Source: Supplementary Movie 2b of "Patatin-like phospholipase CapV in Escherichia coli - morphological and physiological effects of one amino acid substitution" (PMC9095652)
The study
The authors overexpress CapV, or a variant with one amino acid changed (CapV Q329R), from the arabinose-inducible plasmid pBAD28 in E. coli K-12 MG1655, and examine cell shape, division, swimming and other traits.

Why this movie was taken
It is one of a pair of late time points, 22 h after inducing CapV Q329R in TB medium at 37 °C with 0.1% (a) or 0.2% (b) L-arabinose. The file is labelled 2b, so it should be the 0.2% dose; the file order agrees, but nothing in the frames states the dose and a swap with 2a cannot be ruled out. Single field of cells under a light microscope, no fluorescent marker; the dark marks are bacteria. About half of the 631 frames are duplicates. No clock or scale bar is printed, and the frame interval is not stated.

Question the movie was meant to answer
22 h after induction at this inducer dose, what shape and length are the cells, and do any of them actively move?

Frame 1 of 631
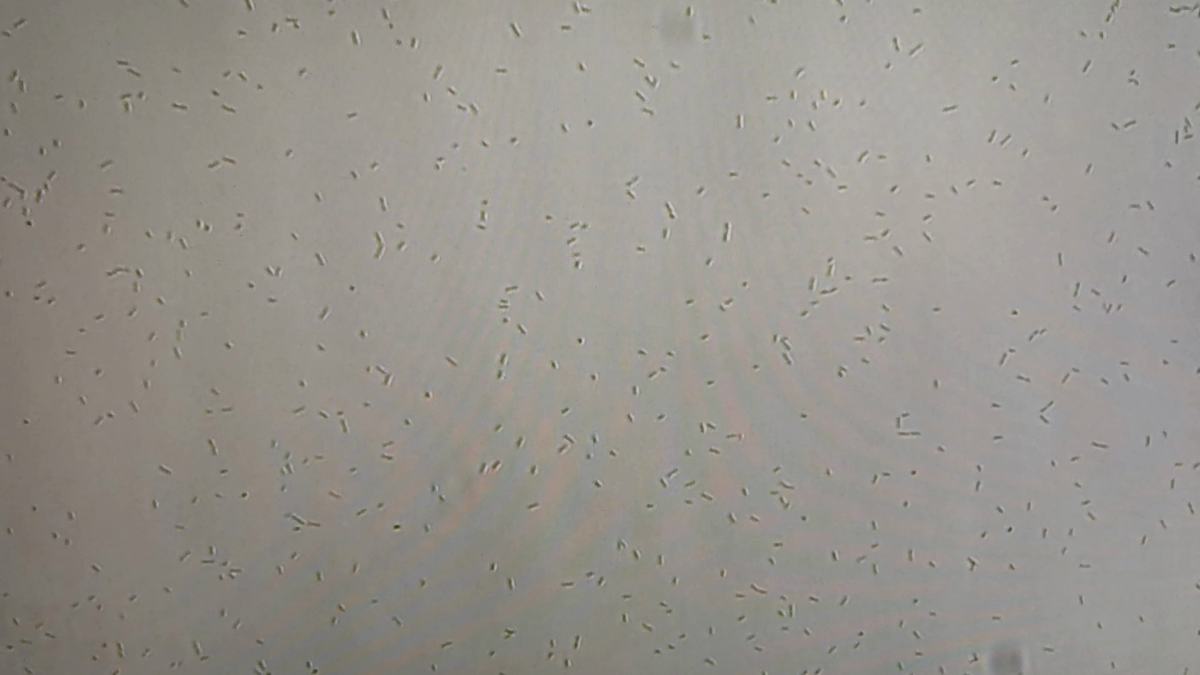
These are E. coli MG1655 cells carrying CapV Q329R on an arabinose-inducible plasmid. Normally a rod elongates by inserting wall along its sides, then an FtsZ ring directs a septum at mid-cell. Rotating flagella, powered by proton flow across the inner membrane, drive swimming. CapV is a patatin-like phospholipase; in other bacteria, related enzymes attack membrane phospholipids when a cyclic dinucleotide activates them during phage defence. Overexpressing the variant therefore tests whether it disturbs division and motility, with filaments the expected sign of blocked division.

At 22 h, the population is almost entirely short, separate rods. Several hundred cells are spread across the field, and none is a long filament; the longest are about two to three times the typical length. Some of these look like two rods joined end to end, possibly late dividers or cells that merely touch. The dot-like cells may be very short, or rods standing on end. Most cells must therefore be completing septation now, or have done so before growth stopped. MG1655 can consume arabinose, so the promoter has probably weakened, and stationary phase also favours short cells. Earlier filamentation cannot be judged here, nor can swimming from one still image.

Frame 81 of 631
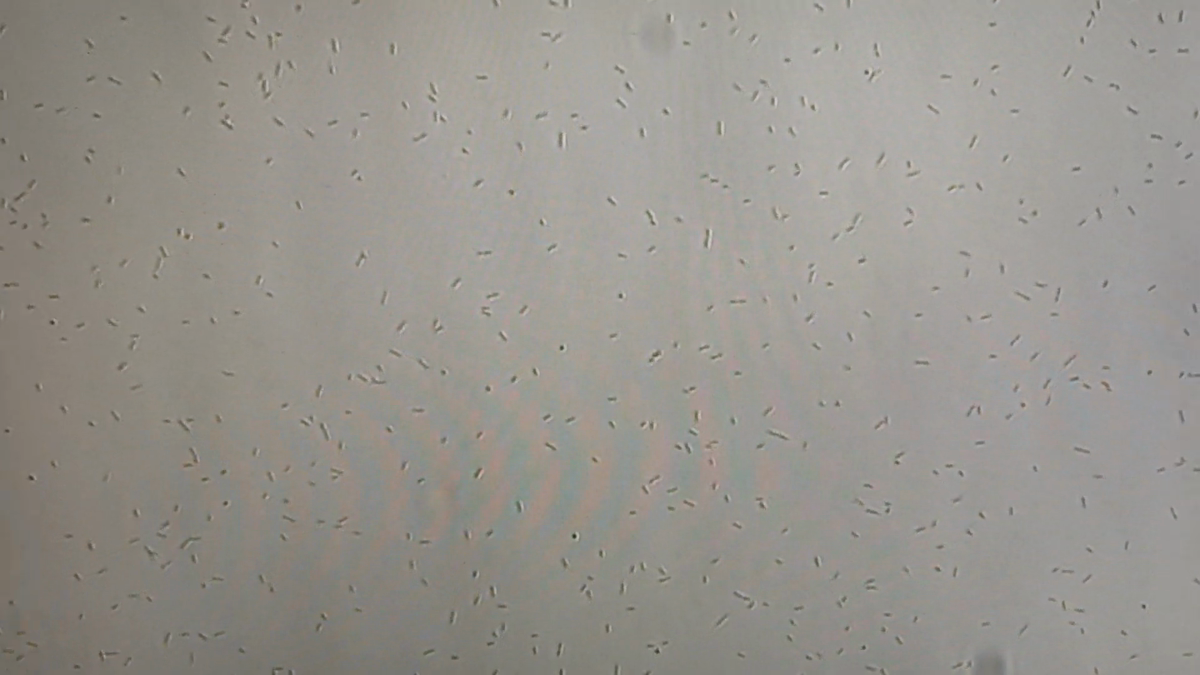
The population divides into cells held in place and cells that swim. Some rods, and one persistent dot-like cell, keep their spacing to one another and to the out-of-focus specks, so they are probably stuck to the glass; the small displacement they share is the whole view drifting. Between them, a little under half of the cells that can be followed travel steadily, about one body length every eight frames, in nearly straight paths along their own long axes. A double-length cell to the right of the centre does the same, covering four to five of its own lengths toward the centre.

The travelling cells head in all directions, with almost no net movement once the drift of the view is removed, so a shared current does not carry them. Brownian motion would not give such even steps aligned with each cell's axis. Rotating flagella are the likely motor, though none is visible here and the unstated frame interval leaves absolute speed unknown. The cells remain short, discrete rods with no filaments, so there is still no sign of blocked division at this time point.

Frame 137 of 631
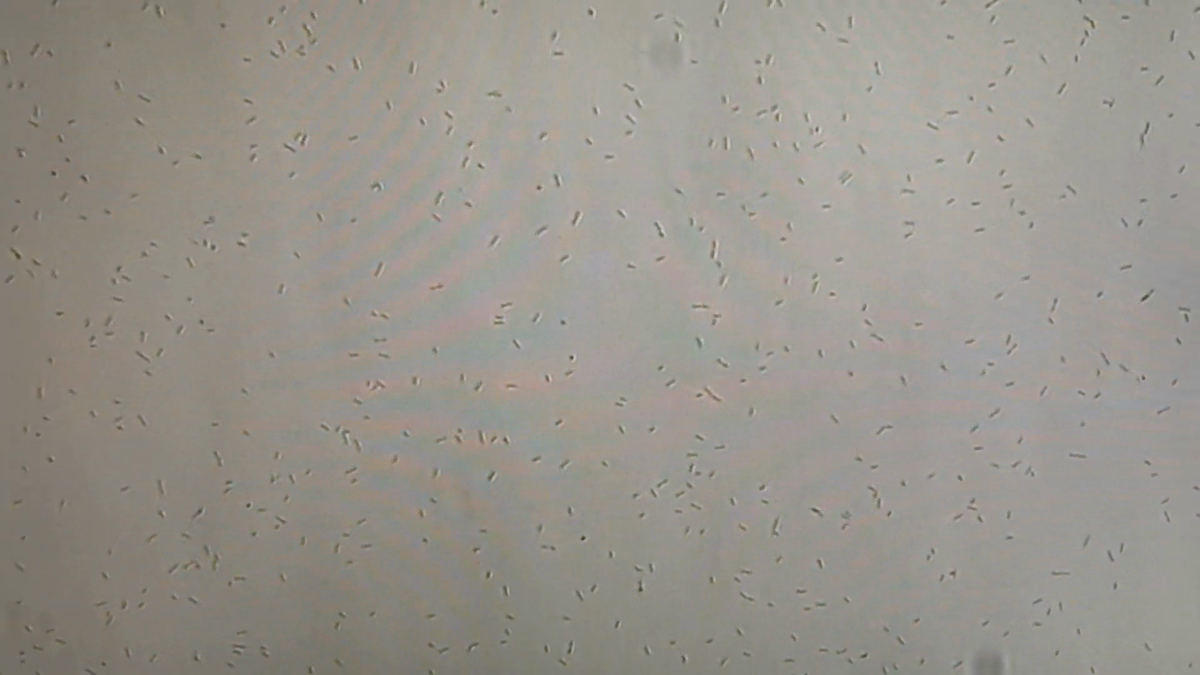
Free cells keep swimming, travelling persistently along their own long axes and in different directions. The double-length cell right of the centre advances more than three of its own lengths up and toward the centre, nearly in line with its long axis. Ahead of it, a single rod heads down and to the left along its axis, while a small dot-like cell crosses the same space up and to the right, almost the opposite way. Nearer the fixed dot-like cell, another rod and a second moving dot both travel down and to the left past attached neighbours that keep their spacing. Brownian motion should not give such steady, aligned travel. A current or local eddy would carry close neighbours together, yet here they oppose one another about as often as they agree.

These cells therefore probably still have working flagella and enough proton motive force to turn them. Steady travel by dot-like cells suggests that at least some of them are motile cells, either very short or seen partly end-on. The longer cell, possibly an unseparated pair, remains far short of a filament, and no division is visible.

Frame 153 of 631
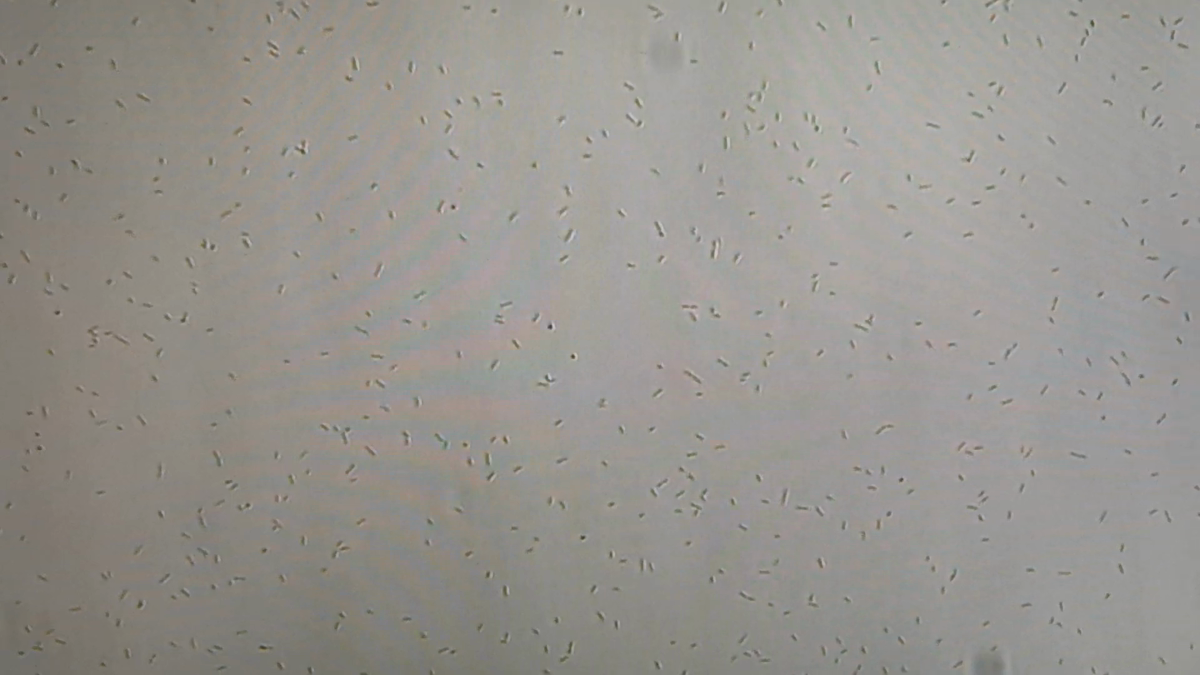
Many free cells are swimming in smooth runs. Over this interval, several single rods cover roughly one to three body lengths at a nearly even pace, each along its own axis: two near the upper centre head up and to the right, others head down and to the right or down and to the left, and the double-length cell moves about its own length up and to the left. Two free cells approach an attached rod from opposite sides and end beside or overlapping it. Such closely neighbouring, opposed paths again exclude carriage by an eddy or shear.

A rod pushed by a bundle of flagella behind it should move this way. I see no clear tumble, the abrupt turn that follows when motors reverse and the bundle loosens, but the interval may be too short. Meanwhile attached cells keep their spacing, so motility is mixed across the population. The long cell swims as a unit without separating, and filaments remain absent.

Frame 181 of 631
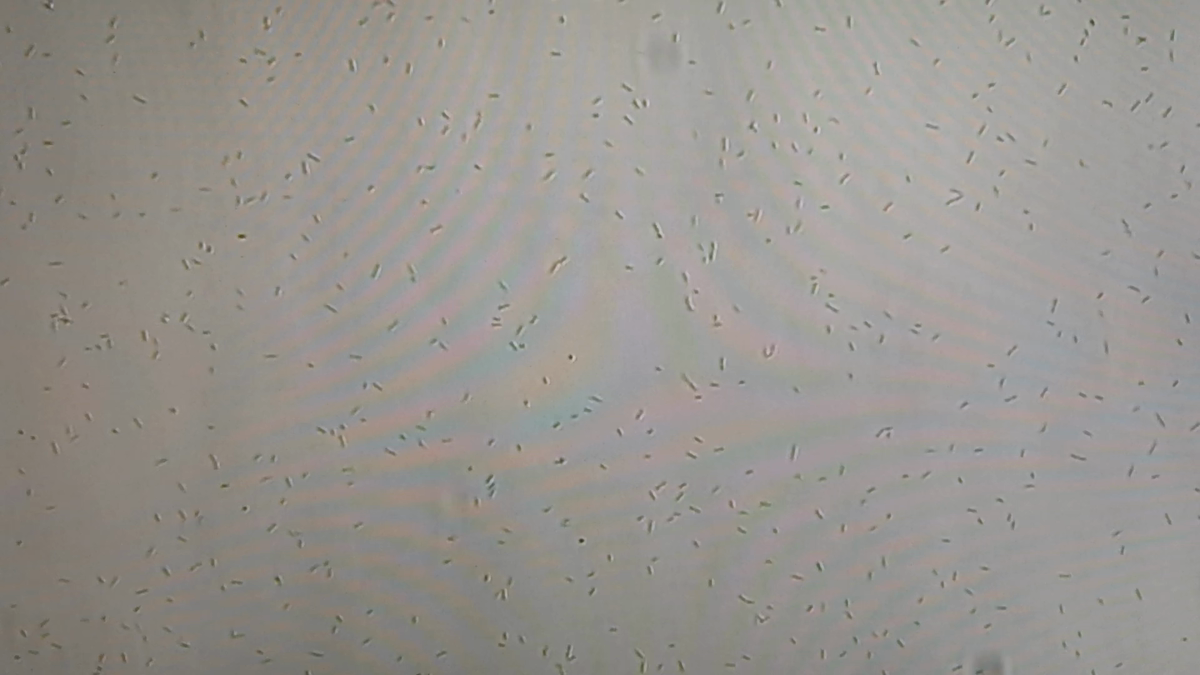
Motile cells keep exchanging places among attached ones, and their contacts with neighbours are brief or newly made. Just below and left of the fixed dot-like cell, a small cluster breaks up: a short cell stays fixed while its partners leave, one swimming about four body lengths away along its axis and another heading off down and to the left. So this cluster was a chance grouping, not siblings still joined after division. Just above, two swimmers converge on one attached rod. A rod slides up to it along its own axis, and a small, nearly round cell arrives from the other side. The round cell's axis is too short to judge, so its course says little about how it is driven.

The double-length cell, which had been swimming toward the centre, now barely shifts and merely tilts. It stops close to a short attached cell and has probably stuck to the glass for now, still as one unit. Some pairs form by collision, so apparent late dividers may be overcounted. Filaments remain absent.

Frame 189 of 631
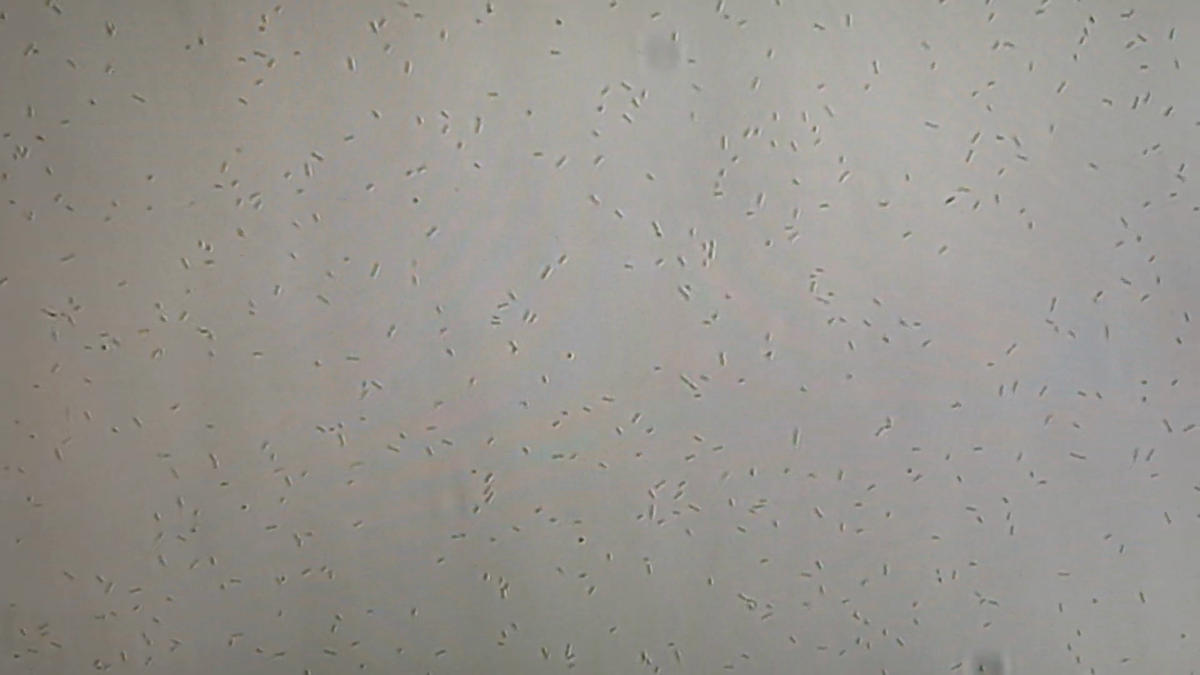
Free rods keep moving along their own axes while attached neighbours hold their spacing. In a short slanted row of four cells below the fixed dot-like cell, two hold still while the other two move apart, one closing on the attached end cell and the other leaving the row. In the group to the upper left, one rod advances about one and a half body lengths in near-even steps until it lies beside an attached cell. Such steady, opposed movement beside fixed cells again points to flagellar propulsion rather than a shared current, though no flagella are visible and I see no clear tumble.

Several apparently joined or odd shapes also resolve into separate short rods. A near-collinear pair slides apart, a compact dark mark becomes two rods in line, and a U-shaped mark right of the centre opens into two cells. Most were probably rods touching or crossing, which supports the overcount of late dividers; final daughter separation remains possible for the collinear pair. The double-length cell stays in place, probably stuck, and no filament appears.

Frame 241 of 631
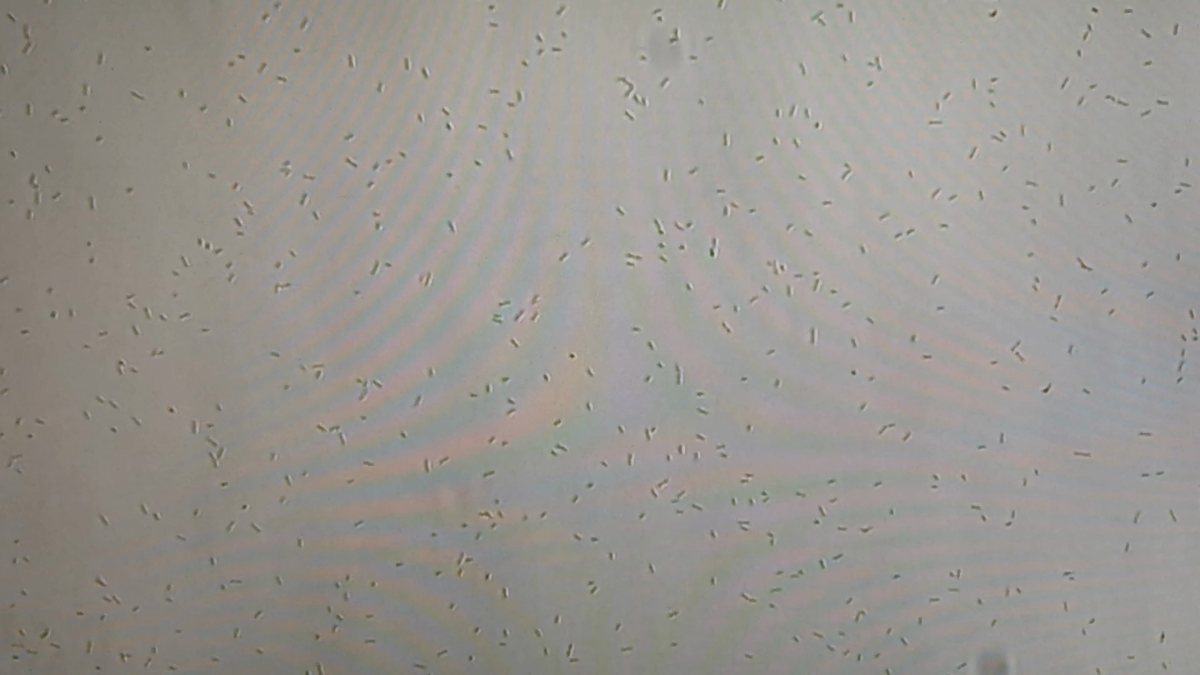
The population keeps separating into attached cells and mobile ones that exchange neighbours, so motility continues and the cells have not settled. Above the centre, a rod in a near-collinear pair slides away along its own axis while its partner stays put, and other rods then appear beside that same partner. These cells are probably swimming past an attached one, though not every path can be followed between frames. In the cluster just below, a lasting pair keeps its spacing while rods next to it briefly cross and part.

The double-length cell hardly travels but turns from oblique to nearly upright, as if pivoting about a contact with the glass; its own flagella, Brownian torque or bumps from passing cells could turn it. One dot-like cell holds its place throughout, whereas another, lower and darker, leaves its spot early. That second cell may have been a rod standing on end that tipped or swam off, but I did not see it do so. No filament or clear division appears.

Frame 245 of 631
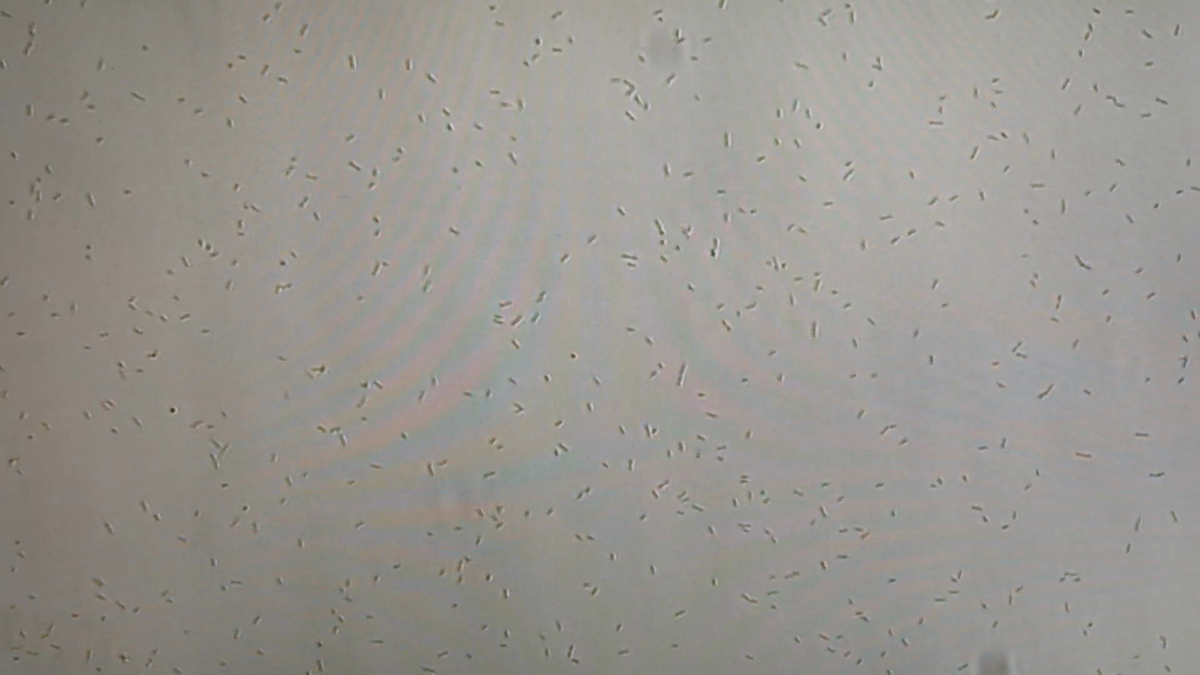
Free rods are sliding past one another and into line, which creates several new "joined" cells by contact. Left of the centre, two side-by-side rods shift in opposite directions along their axes until they lie nearly end to end. Lower down, two separate rods close the gap and touch, forming a bent double-length shape; another two approach near the double-length cell. These pairs were separate at the start, so they are not daughters held by an unfinished septum. This further supports my view that late dividers were overcounted.

Each free cell covers only about half a body length in so short an interval, but the steps are as large as in the earlier runs and lie along the cells' axes, so these are swimmers meeting one another rather than rods jostled at random. The double-length cell rocks through upright to lean the other way without travelling, consistent with a tethered cell pivoting. The central dot-like cell stays fixed, while another at the left darkens in place, perhaps from a change in height or tilt. No filament or division appears.

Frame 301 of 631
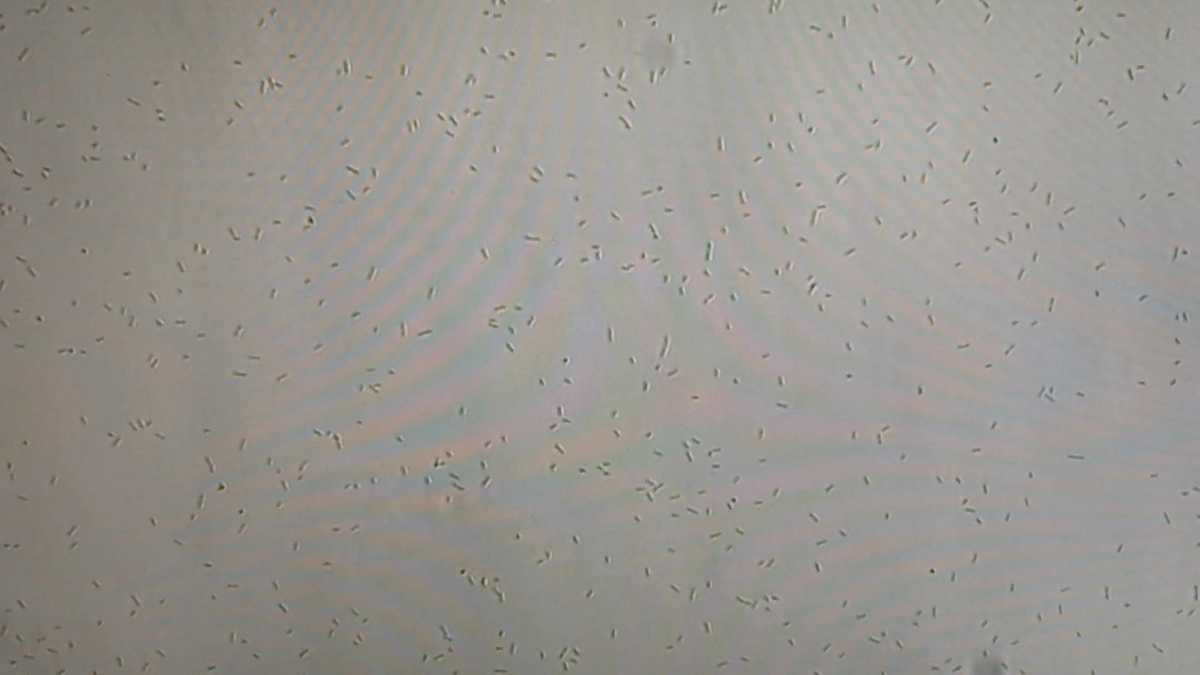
Motility continues, with free rods changing neighbours around cells that stay put. From the small group left of centre, one rod works its way along its own axis until it lines up end to end with a rod that had kept its place. The double-length shape does not last, so this was again probably contact rather than an unfinished septum.

I called the double-length cell tethered, but it creeps by about its own length relative to the fixed dot-like cell and the specks, so it is loosely held or drifting slowly near the glass; weak flagellar thrust could also contribute.

The left-hand dot-like cell that had darkened is no longer there, and similar dark dots now appear elsewhere. That turnover suits rods tilting on end or changing depth better than a fixed class of very short cells, although I could not follow one converting. No filaments or completed divisions appear.

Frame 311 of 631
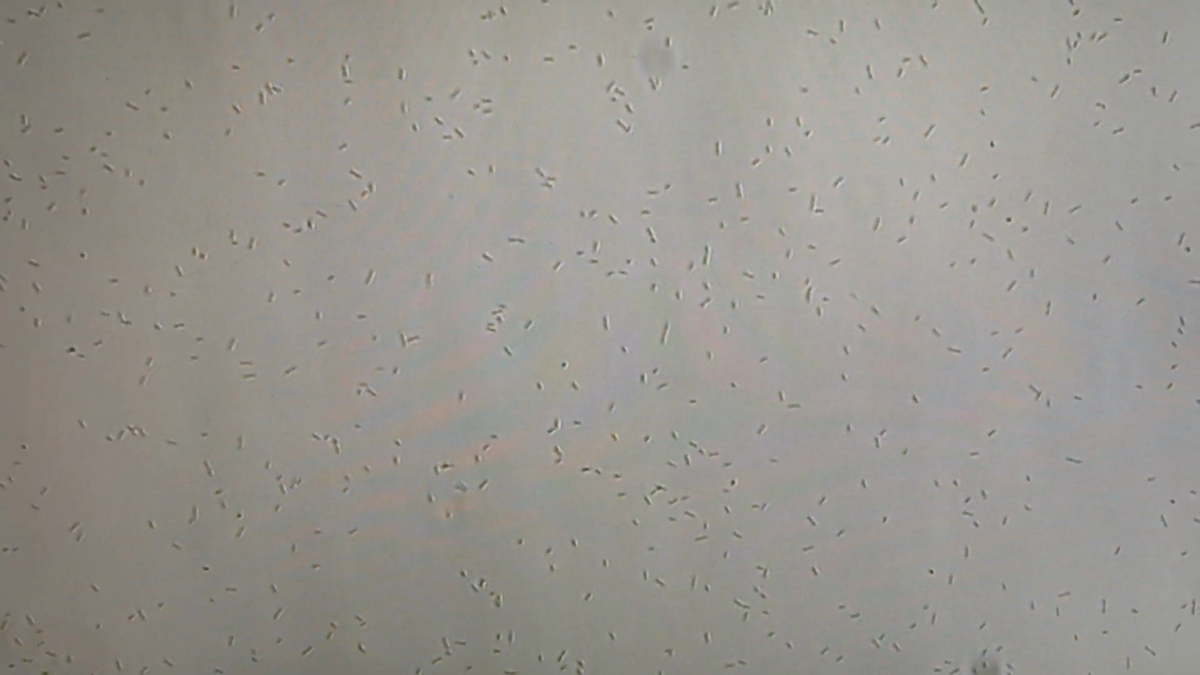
The double-length cell is moving again, probably under its own weak propulsion. It slides along its long axis by most of its own length while the fixed dot-like cell hardly shifts, then nearly stops. It leaves behind a short cell that had touched its trailing end and stays in place, and another nearby rod moves roughly the opposite way. A shared current does not explain that contrast, so "tethered" was too strong; intermittent surface contact fits better, though Brownian motion could contribute over such a short step.

Contacts keep turning over. Left of the centre, spread-out rods draw into a tight stack. Just below the centre, a second rod meets one that stays put, forming a bent shape, while a nearby close pair slides apart into a loose line. These groupings again look like encounters between motile and attached cells rather than division products. No filament or division appears.

